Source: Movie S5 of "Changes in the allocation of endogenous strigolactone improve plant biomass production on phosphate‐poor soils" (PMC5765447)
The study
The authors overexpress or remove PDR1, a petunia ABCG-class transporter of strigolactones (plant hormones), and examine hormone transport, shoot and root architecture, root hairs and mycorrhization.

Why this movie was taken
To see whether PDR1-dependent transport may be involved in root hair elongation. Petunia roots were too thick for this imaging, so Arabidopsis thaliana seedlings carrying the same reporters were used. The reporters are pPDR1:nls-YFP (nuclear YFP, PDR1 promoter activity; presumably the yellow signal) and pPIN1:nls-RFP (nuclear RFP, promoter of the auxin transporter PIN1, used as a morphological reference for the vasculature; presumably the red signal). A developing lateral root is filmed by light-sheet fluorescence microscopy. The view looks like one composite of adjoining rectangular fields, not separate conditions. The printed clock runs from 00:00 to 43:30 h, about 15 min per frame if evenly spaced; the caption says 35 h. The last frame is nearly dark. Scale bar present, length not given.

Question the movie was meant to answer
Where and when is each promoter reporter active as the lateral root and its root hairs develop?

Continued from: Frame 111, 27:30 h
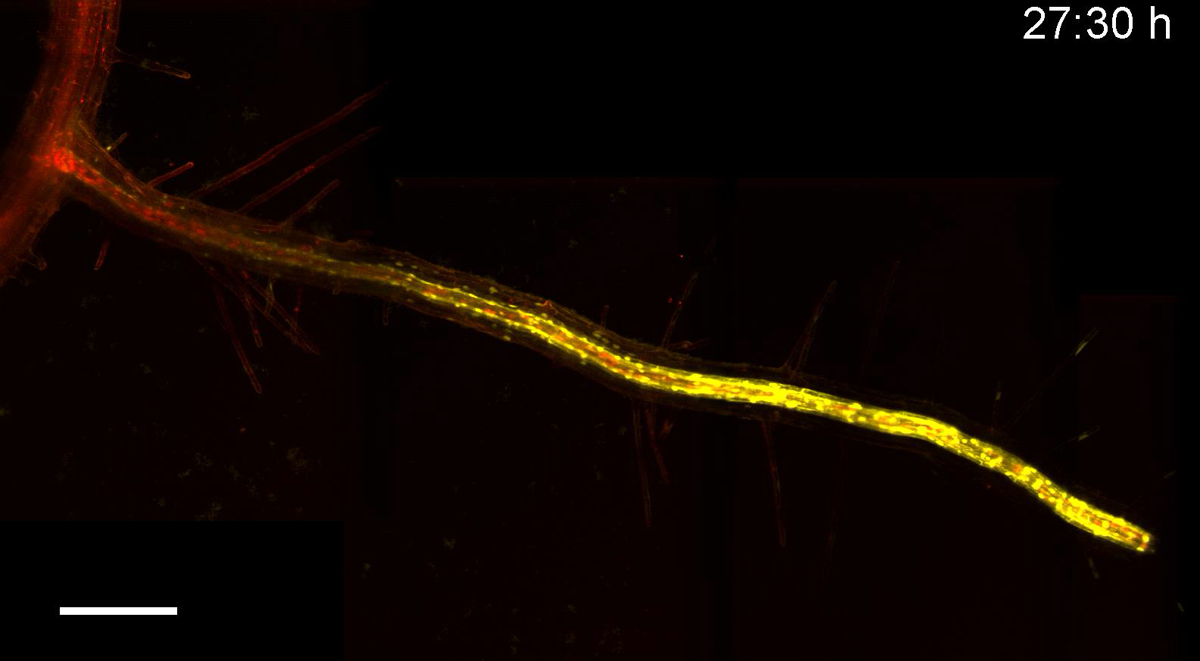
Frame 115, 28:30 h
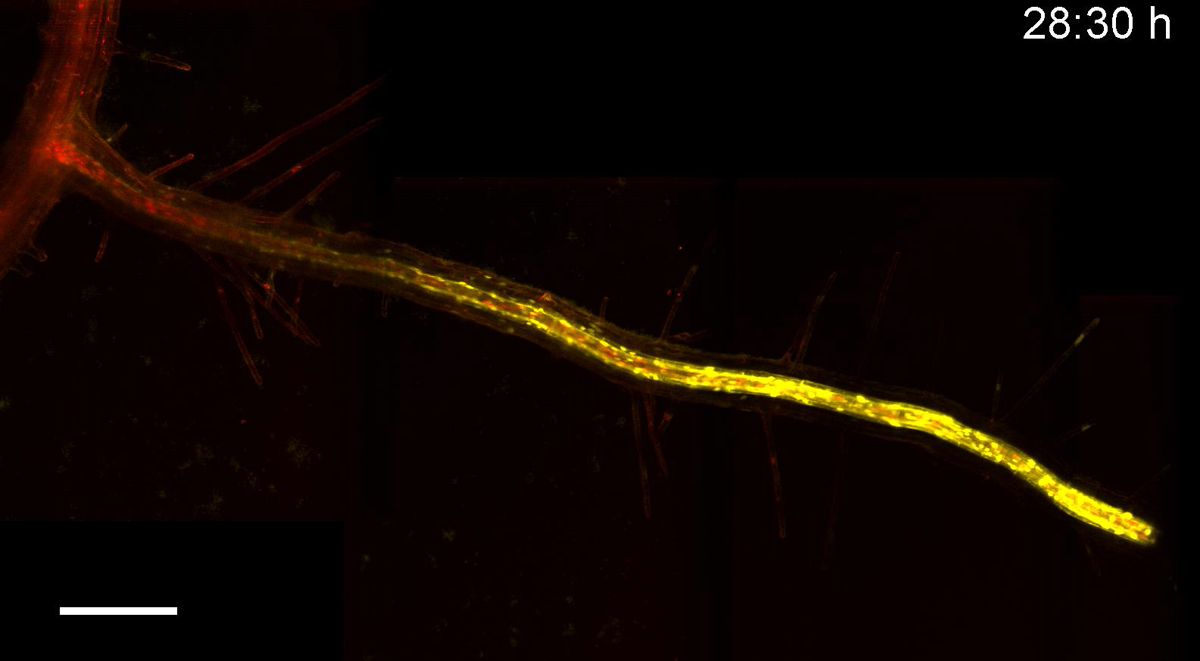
The pPDR1 switch-on is complete in the visible lateral root, and the tissue is now consolidating rather than advancing to a new state. In the youngest stretch still in view, separate positive nuclei merge further into the sheath and gaps between them narrow. The resident cells are probably accumulating more reporter, although a stable YFP could keep building up after promoter activity levels off. Toward the base, pPDR1 remains weak and the pPIN1 core stays exposed, so the age gradient persists.

The youngest visible hairs have now almost stopped growing: once the small sideways shift shared by root and hairs is discounted, their lengths barely change. In the longest of them, the pPDR1-positive spot, probably its nucleus, stays near the tip. The rearward movement seen earlier in a hair that had stopped growing has therefore not begun here, so nuclear retreat may lag behind growth arrest. The meristem and the true pPDR1 front remain out of view, so root elongation itself cannot be judged here.

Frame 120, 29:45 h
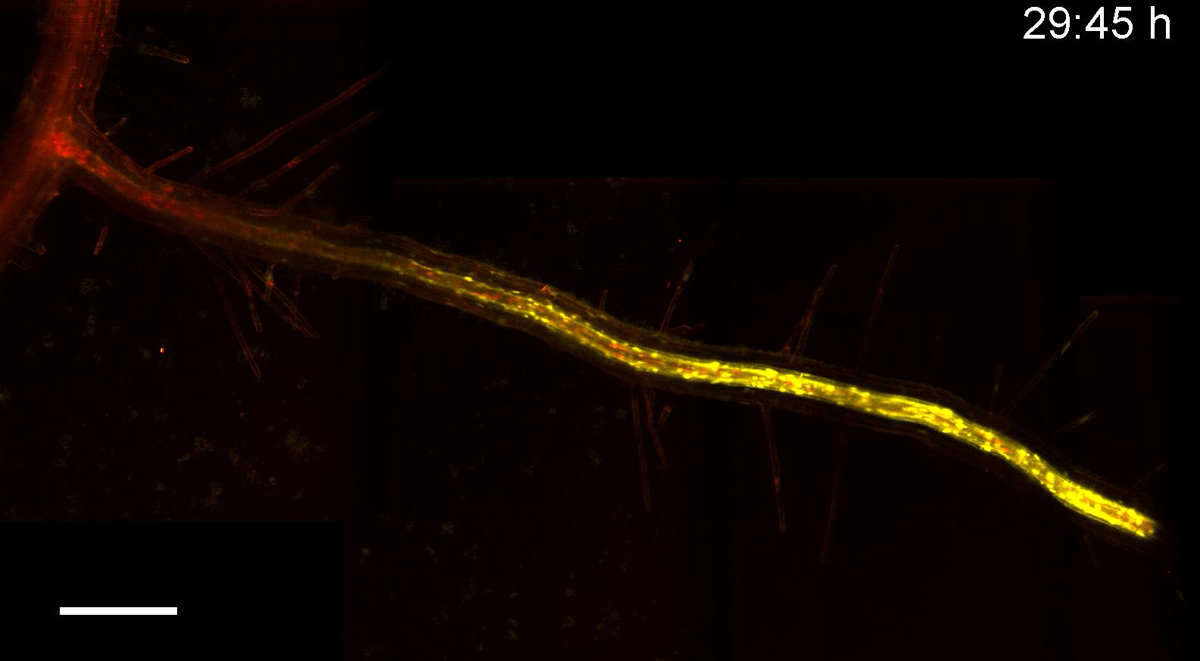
The youngest hairs in view are moving into their post-growth state. In the longest one, which nearly stopped elongating around 27:00 h, the pPDR1-positive spot, probably the nucleus, stays close behind the tip until about 28:30 h. It then retreats along the shaft by about a sixth of a scale-bar length, becoming dimmer and more drawn out, while the hair keeps its length. In a shorter neighbour nearer the base, a similar spot starts baseward after about 29:15 h. This supports the earlier suggestion that nuclear retreat lags behind growth arrest, here by about an hour and a half in the longest hair. In growing hairs, the nucleus tracks the tip at a constant distance in an actin-dependent way (PMC13596882), so the retreat probably reflects release from that positioning. The fading fits declining promoter activity after growth, although bleaching or a change in focus could contribute.

In the root, the pPDR1 sheath has stopped filling in. Through its middle stretch it becomes patchier, exposing more pPIN1 core, so this tissue is probably at or just past peak reporter level. The meristem and true front remain out of view.

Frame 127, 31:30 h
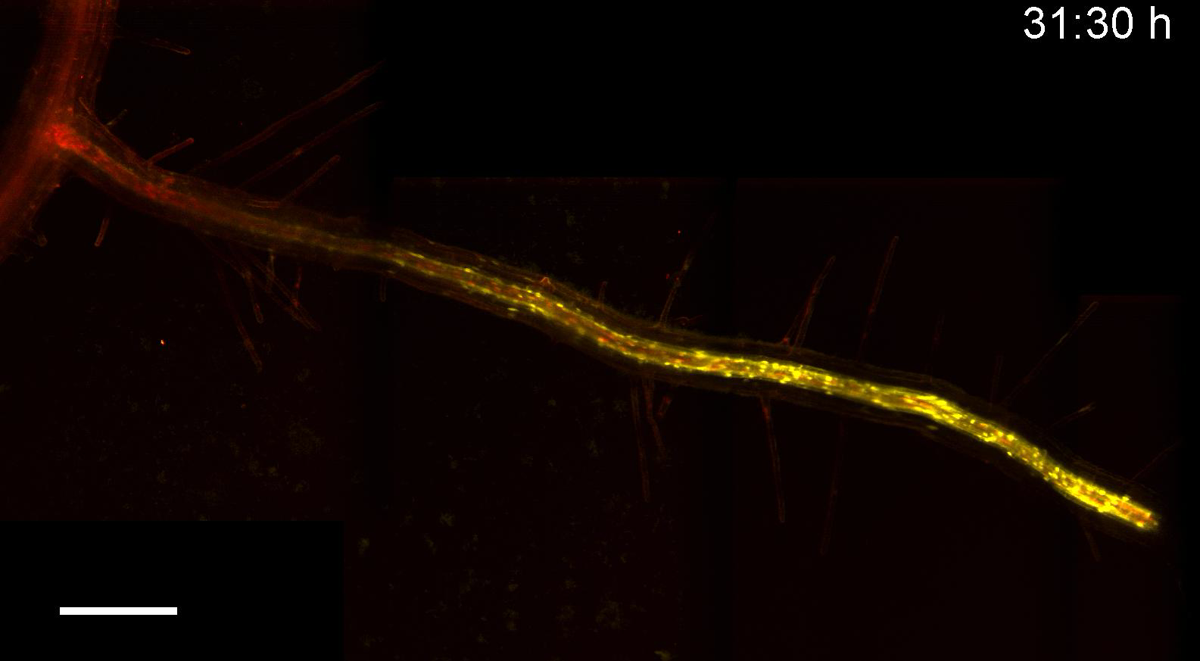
The lateral root tissue still in view is passing its pPDR1 peak, and the decline now reaches the youngest visible stretch. The sheath that merged there at about 27:00–27:30 h thins gradually and breaks back into separate nuclei and files, with pPIN1 nuclei showing between them. Peak reporter level may therefore last only a few hours after switch-on, as nls-YFP turnover begins to outpace new synthesis. However, tissue of widely different ages now loses a similar share of its YFP signal, about a fifth in most stretches. Such a shared fall is also what bleaching or weaker detection would produce, so age-linked down-regulation is not proven.

The hairs hold their length apart from a small shift shared with the root. In the longest young hair, the probable nucleus retreats further until about 30:30 h, about a quarter of a scale-bar length in all, then edges back tipward while fading. In the short hair nearer the base, a similar spot runs to the hair's base by 30:15 h and is lost from view. In another short neighbour, a pPDR1-positive spot remains near the tip but dims, so fading does not require nuclear retreat.

In one long older hair basal to the bend, two compact pPIN1-channel spots now travel at once, so they cannot both be nuclei.

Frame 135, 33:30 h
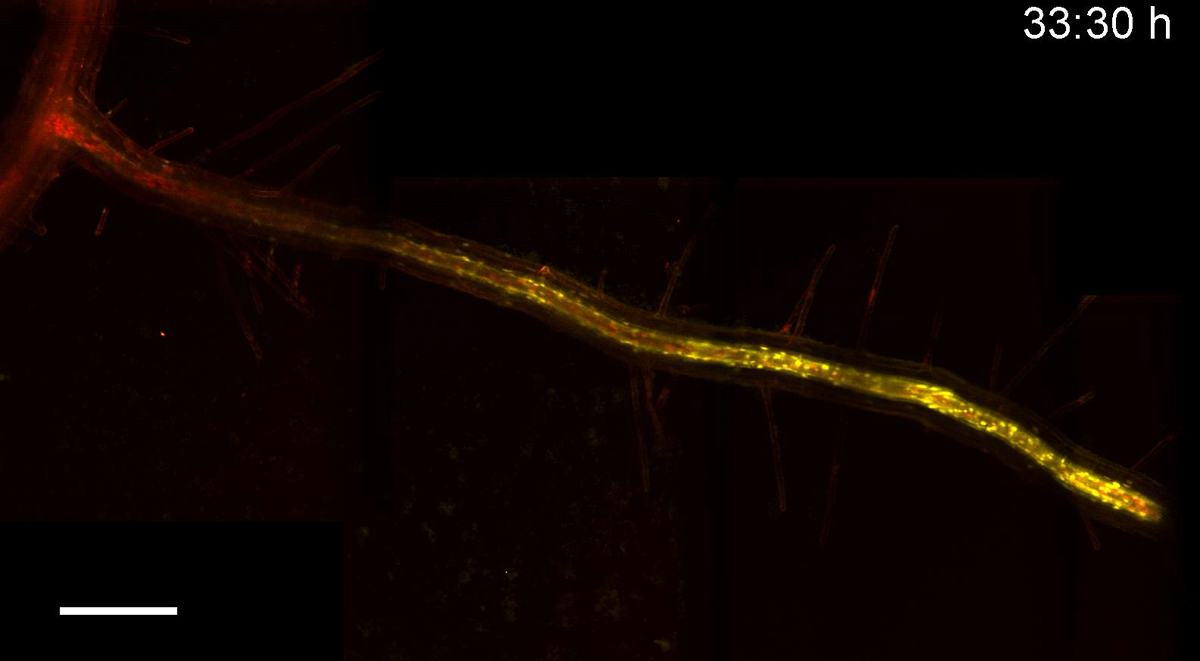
The lateral root tissue still in view keeps moving past its pPDR1 peak. The sheath thins slowly: bright nuclei become fewer, especially just basal to the bend, leaving a dim haze between them, while pPIN1 nuclei remain visible in the core, even at the youngest visible end, where they do not dim. Because pPIN1 signal does not fall in step there, a general loss of detection is less likely to explain the whole decline. The fall in pPDR1 is, however, shared by stretches of different ages, and YFP can bleach faster than RFP, so falling promoter activity with reporter turnover remains only one explanation.

The hairs have finished growing but remain alive inside. In one long hair basal to the bend, a compact spot in the pPIN1 channel brightens, moves tipward by about a fifth of a scale-bar length until about 32:15 h, then drifts back along the shaft by roughly a seventh while the hair keeps its length. A second, fainter spot shares the shaft until about 33:00 h. Such reversals show moving cell contents, probably carried along actin, rather than fixed autofluorescence. The brighter spot could be the nucleus, but both cannot be; focus may explain the brightening. Root and hairs also shift sideways together, without measurable growth.

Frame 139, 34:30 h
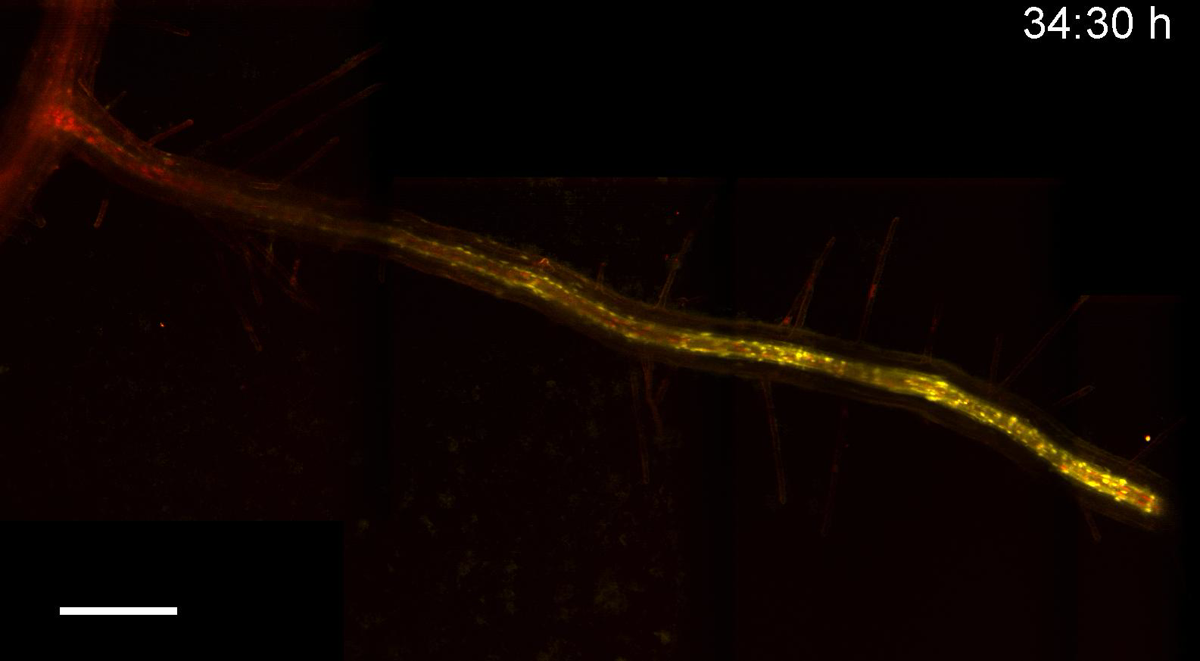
The lateral root tissue in view continues its slow decline from peak pPDR1 activity and enters no new developmental state. Positive nuclei in the sheath dim a little further, and those tipward of the bend stand out more as separate points, while pPIN1 nuclei remain visible in the core. This fits nls-YFP turnover outpacing new synthesis, but an hour is too short to separate that from bleaching or changing focus.

The hairs remain mature and do not lengthen; they move with the root in a small sideways shift. In the long hair just basal to the bend, the probable nucleus, marked in the pPIN1 channel, now holds its place along the shaft, so its earlier retreat has paused. In the short hair near the youngest visible end, the pPDR1-positive spot by the tip fades further without clearly retreating, again separating reporter loss from nuclear movement. A compact spot bright in both channels appears outside the root beside another hair; without a visible link to a cell, it is not evidence of new promoter activation.

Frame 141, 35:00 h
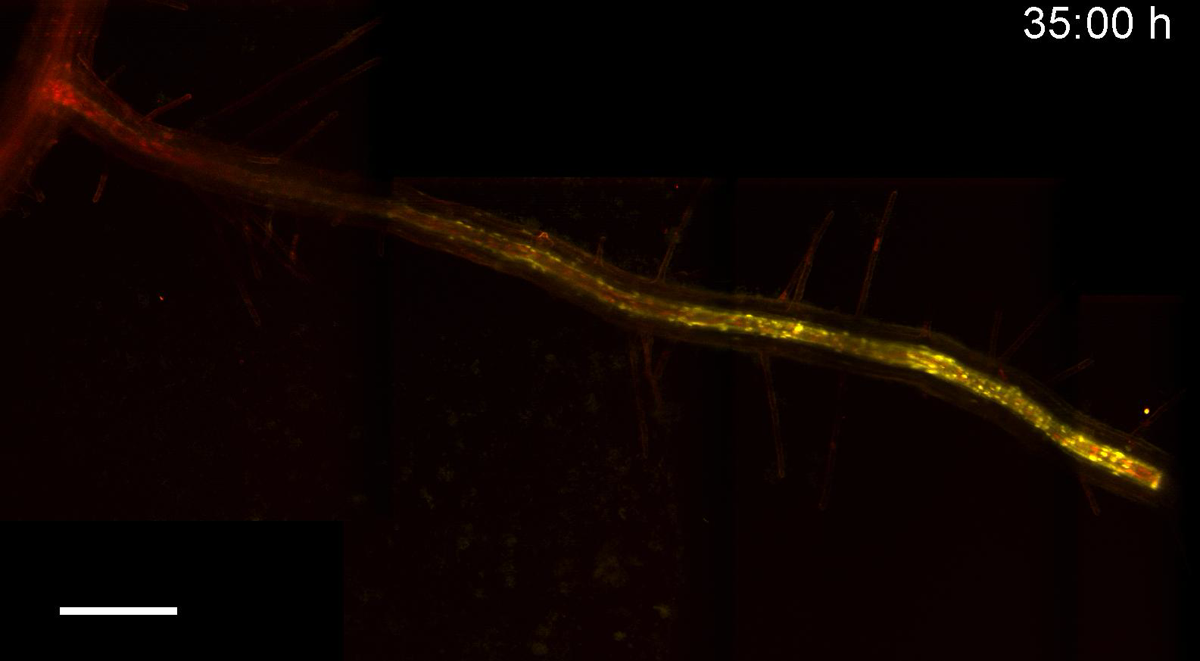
The root hairs have stopped growing but still move their contents actively. In the long hair just basal to the bend, the compact spot in the pPIN1 channel, perhaps the nucleus, ends its pause and travels tipward by nearly a fifth of a scale-bar length, mostly after 34:45 h, while the hair keeps its length. This second reversal shows continuing two-way transport in a mature hair, probably along actin. It does not by itself identify a nucleus, because other organelles also move in both directions along actin in root hairs (PMC3953408). Tipward movement here does not mean renewed tip growth.

In the root, pPDR1 activity persists around the core without a new phase. Several pPIN1 nuclei show more clearly between the pPDR1 nuclei near the youngest visible end, but a focal change could explain this.

Parent root, lateral root, hairs and the spot outside the root all shift together by about a fifth of a scale-bar length, faster than in the hours before, so this displacement is specimen drift, not growth or bending.

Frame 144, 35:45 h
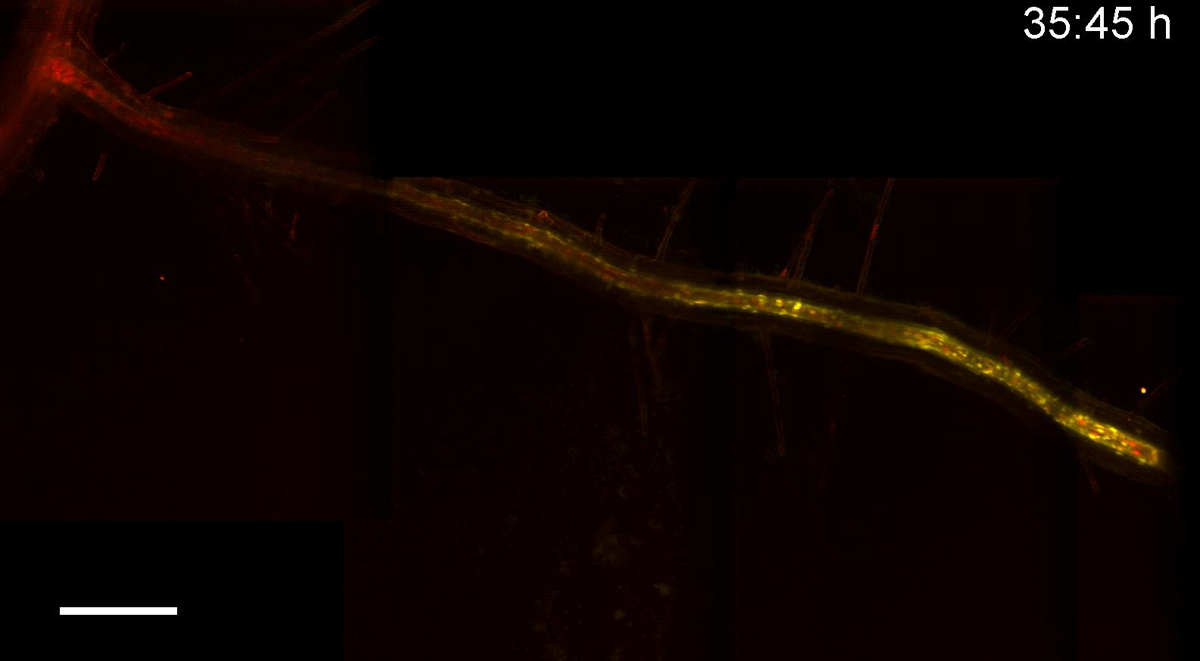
The lateral root tissue in view has settled into mature maintenance, with no measurable growth and no new zone of promoter activity. Parent root, lateral root and hairs move together by nearly a fifth of a scale-bar length, so this is specimen drift.

pPDR1 nuclei dim along the sheath, especially around the bend, while pPIN1 nuclei stand out more clearly among them at the youngest visible end. This could reflect nls-YFP turnover, but hair outlines and background fluorescence fade over the same 45 minutes. Weaker detection or a shift in focus therefore probably contributes, and this drop adds little evidence for promoter down-regulation.

In the long hair basal to the bend, the probable nucleus mostly holds its position along the shaft, then slips slightly baseward after 35:15 h and looks more drawn out. Its tipward run has thus ended, consistent with continued back-and-forth positioning, probably along actin. Drift has carried this hair's tip out of the imaged field, so its visible shortening is not retraction.

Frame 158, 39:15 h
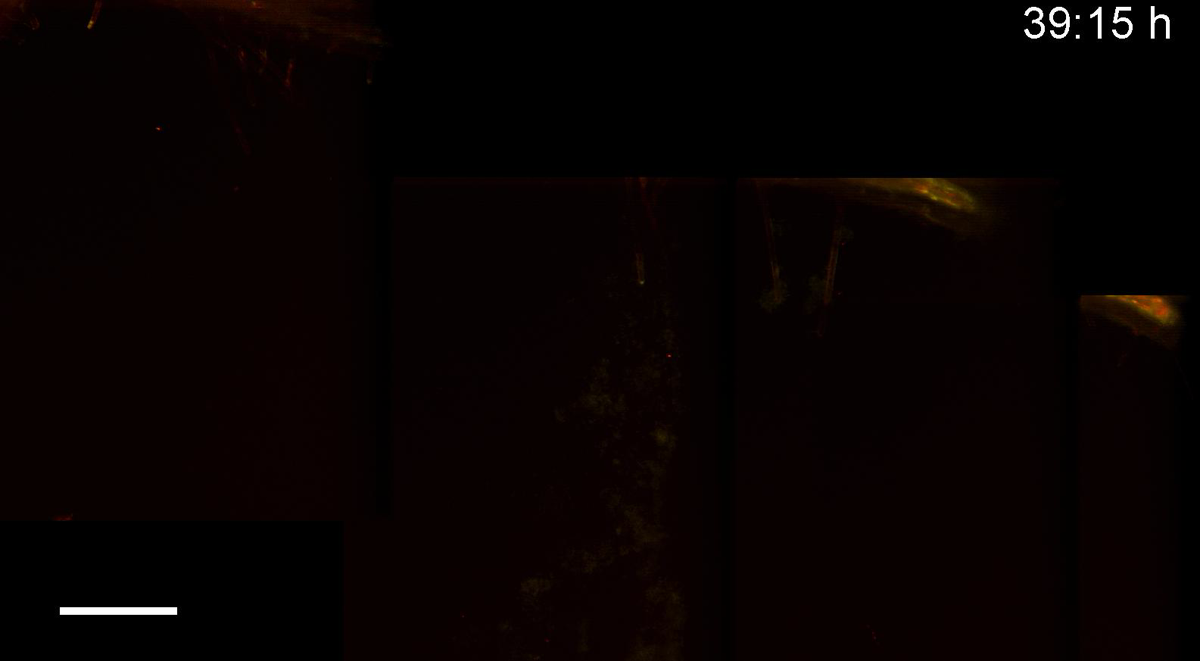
The root's developmental state can no longer be followed, because the seedling drifts out of the imaged volume; nothing shows renewed growth. Parent root, lateral root and hairs, along with loose particles around them, shift together by about 1.3 scale-bar lengths, gradually at first and faster after about 37:00 h. The apparent break tipward of the bend from about 37:30 h is tissue crossing the limit of the imaged fields, not injury, and the "shortening" is cropping.

Wherever the lateral root stays visible, its core still carries both reporters until the end, with pPIN1 increasingly prominent at the youngest end. The spot outside the root also fades first in the YFP channel, while its pPIN1-channel signal still looks strong. If it is not a nucleus, this hints that detection can fall unequally, which would weaken the argument that persistent pPIN1 signal favours true pPDR1 down-regulation. Its pPIN1-channel signal is near the display maximum, however, so a real fall there could be hidden.

In the long hair basal to the bend, the compact pPIN1-channel spot lies farther tipward at 36:15 h, just before being cropped, consistent with continued shuttling. Lower-flank hairs show no clear elongation.

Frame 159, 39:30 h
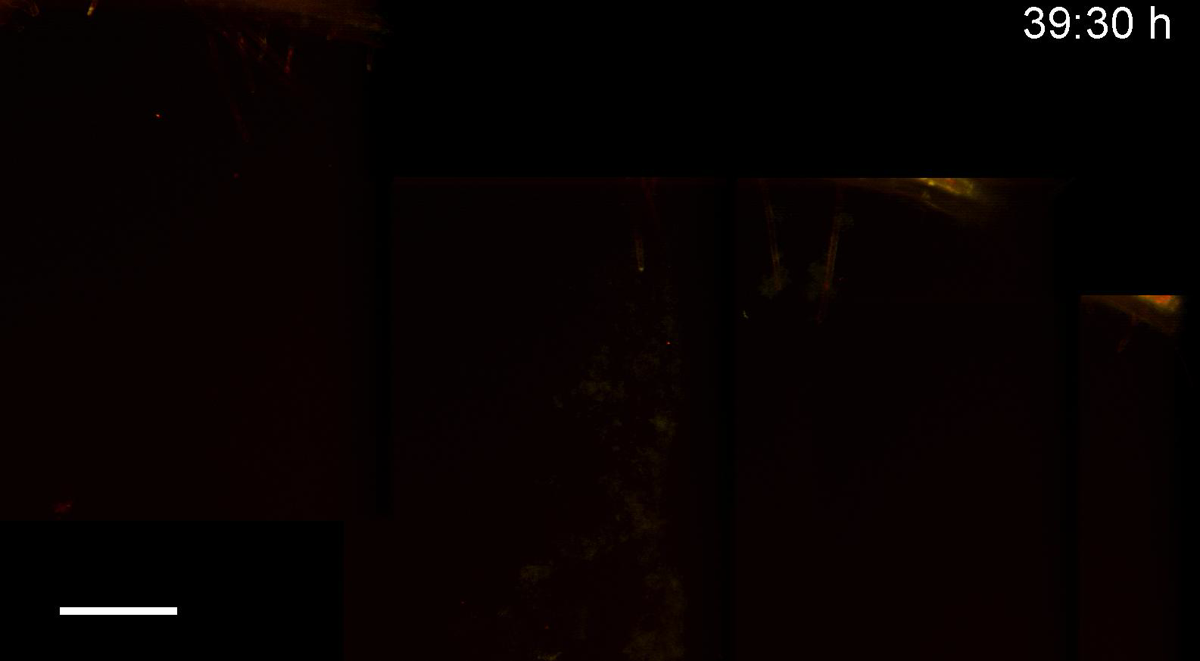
The lateral root shows no sign of growth or a new promoter response over these 15 minutes, as the seedling continues to drift out of the imaged volume. Root, hairs and the particles clinging to them shift together by about a tenth of a scale-bar length, so the shrinking visible strips of root reflect cropping rather than contraction.

The remaining lateral root still carries pPDR1 signal around its core, with pPIN1 signal strongest at the youngest visible end. Some of this could be reporter made earlier, so it does not prove that either promoter is active now.

The hairs hold their length, and the spot near the tip of one cropped hair keeps its place, with no detectable nuclear movement. A short segment below the youngest end becomes clearer in the pPIN1 channel. It was faintly present before and moves with the root, so it is probably a hair coming into focus rather than new outgrowth or promoter activation.

